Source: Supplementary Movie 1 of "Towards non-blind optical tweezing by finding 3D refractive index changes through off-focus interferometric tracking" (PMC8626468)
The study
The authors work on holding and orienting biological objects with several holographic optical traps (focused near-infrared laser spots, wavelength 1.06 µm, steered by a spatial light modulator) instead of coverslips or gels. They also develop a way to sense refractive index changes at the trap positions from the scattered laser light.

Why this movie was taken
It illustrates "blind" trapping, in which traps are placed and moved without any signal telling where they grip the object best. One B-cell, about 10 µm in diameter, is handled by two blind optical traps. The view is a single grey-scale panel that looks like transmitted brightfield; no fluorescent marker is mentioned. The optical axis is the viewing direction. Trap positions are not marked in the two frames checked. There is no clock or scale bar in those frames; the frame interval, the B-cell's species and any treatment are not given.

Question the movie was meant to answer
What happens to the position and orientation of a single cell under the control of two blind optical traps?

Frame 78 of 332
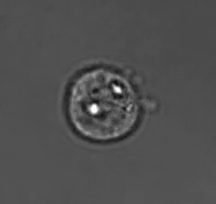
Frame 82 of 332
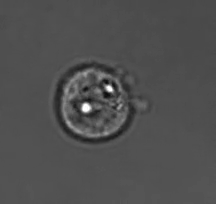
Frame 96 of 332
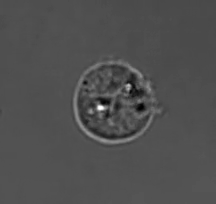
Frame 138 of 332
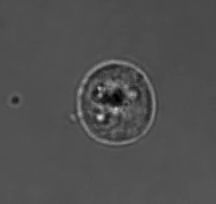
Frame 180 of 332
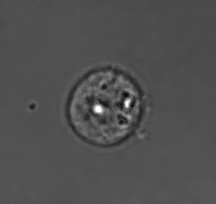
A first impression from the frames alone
The repeated pose is not the same: between the first and second revolutions the cell slipped about 30 degrees about the optical axis, then repeated without further slip. Frames: the line from the round spot to the elongated body points about 40 degrees above horizontal at 1, 76, 82 and 86, but only about 10 degrees above it at 180, 190, 284 and 289 (estimated by eye). Both protrusions shift in the same sense by a similar angle between 76-82 and 190. Several landmarks agreeing implies a whole-body turn, not a moving granule. The far-side views agree: the granules beside the dark mass sit differently at 48 than at 142 and 246, while 142 and 246 match each other. The notes and summary treat these poses as nearly identical. Inference: the second revolution did not close on itself, and the third did. That fits either one grip slip or relaxation onto a stable turning path set by the cell's own index landscape. Three cycles cannot separate these.

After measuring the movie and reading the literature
Laser-turned cell tilts, returns, then tilts again
One white blood cell turned by two laser traps came back tilted by about 30 degrees after its second turn, but not through one clean slip: it tilted away three times in the movie, came back twice, and had not come back the third time when the movie ended.

What cannot be tested comes first: the traps are not marked, so slip against them, the proposed cause, is inferred; and there is one cell.

A round B cell is turned over and over by two laser traps whose grip is not sensed. The first reader saw that its recurring pose is tilted by about 30 degrees between the first and second returns and unchanged between the second and third.

The pixels bear this out. Rotating the pose at frames 76-86 by 28-32 degrees makes it match frames 187-191 with correlation about 0.9; unrotated, the match is near zero. The second and third returns agree within 4 degrees. On the far side the tilt has the opposite sign (-32 to -38 degrees), as a whole-body change predicts and a turned camera does not. A body shape fitted to the last turn alone predicts three landmarks elsewhere to about 1 pixel, against about 6 for scrambled landmarks, so granules did not simply migrate.

The story built on this needs correcting. I solved for the body axis lying along the turning direction, with simulated reading error. At frame 1 it is 30 degrees from its later position; by frames 17-21 about 10, although image matches there are weak. It then swings to 59 at frame 55, returns to 7 at 125, swings to 49 at 151, returns to 13 at 171, stays within 18 through 302, and leaves again to about 30 by 310-320. That is three departures, two returns, and one departure unreturned when the movie ends. Single values carry errors of 10-20 degrees. 'One slip, then no further slip' is therefore wrong, though the matched poses behind it are right.

The likeliest cause is ordinary: two point traps hold a near-sphere poorly, so it slips and re-seats. One test did not help: focus change is not clearly larger during departures. An operator changing the traps could look similar. Two returns in three hint at a preferred path set by the cell's uneven refractive index, a principle in print, but the last departure speaks against strong attraction.

The authors state that blind traps slip repeatedly in clusters and sketch the instability in Fig. 2c; nothing I read measures this cell. In their doublet movie, two neighbouring pose pairs of eight are turned by about 20 degrees, four agree within 6, one is doubtful and one is a false match. Ordinary spheres in two traps are known to be free to spin. What is left as new is the measured record of one cell.

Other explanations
1. One isolated slip, then exact repetition: about 0.05. For: rest 2 equals rest 3. Against: 3 departures, two of them outside a single slip; pole already near the later path at frames 17-21.
2. Strong attraction to one stable path set by the cell's index landscape: about 0.15. For: approaches at frames 1-19, 55-125 and 151-171. Against: 1 of 3 departures not reversed; the path is left again soon after being approached; one cell, no random starts.
3. Operator or trap program changed the drive: about 0.2 as sole cause. For: focus swings at 94-100, 198-204 and 302-306 look like depth changes, and the third departure follows the last. Against: the first two swings are not followed at once by a departure. Cannot be excluded, since traps are not shown.
4. Granules moved inside the cell: under 0.03; held-out rigid residual about 1 px.
5. Turning phase mistaken for tilt: under 0.03; whole-image match near 0.9 after in-plane rotation, opposite sign on the far side.
6. Camera rotation or splice: under 0.02; opposite signs on near and far sides exclude a camera turn.

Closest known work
Nearest: PMC8626468 (source, passages opened) - reports repeated slipping of blind traps. Left as new: only the measured orientation record of this one cell, with 3 departures and 2 returns. PMC7612066 (passages opened): a non-birefringent sphere in two traps is not rotationally confined and can spin uncontrollably; same geometry, beads, no returns. PMC5458125 (passages opened): objects turn to maximise overlap with bright field, and non-spherical particles can move unstably; no repeated blind turning. PMC4263128 (passages opened): HL60 cells orient by overlap of high-index regions with bright field; fibre trap, about the laser axis. PMC8126562 (passages opened): misorientation within 4 deg, over 12 deg at one angle; structured light. PMC5323858 (search listing only): dielectrophoretic rotation.

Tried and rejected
Focus change as a marker of slip: tested on rim brightness and dropped (7.4 in departures, 5.9 elsewhere). Quarter-turn in-plane registration as a tilt test: dropped, because a body-axis change appears there as out-of-plane tilt. One constant tilt through cycle 1: dropped, because landmarks at frames 15-25 break it. Movie 2 automatic matches taken at face value: narrowed after viewing, one of 8 was false. Frames 33-41 left out of the fit because defocus hides the lower granule; Movie 3 not tracked because the cluster overlaps itself.

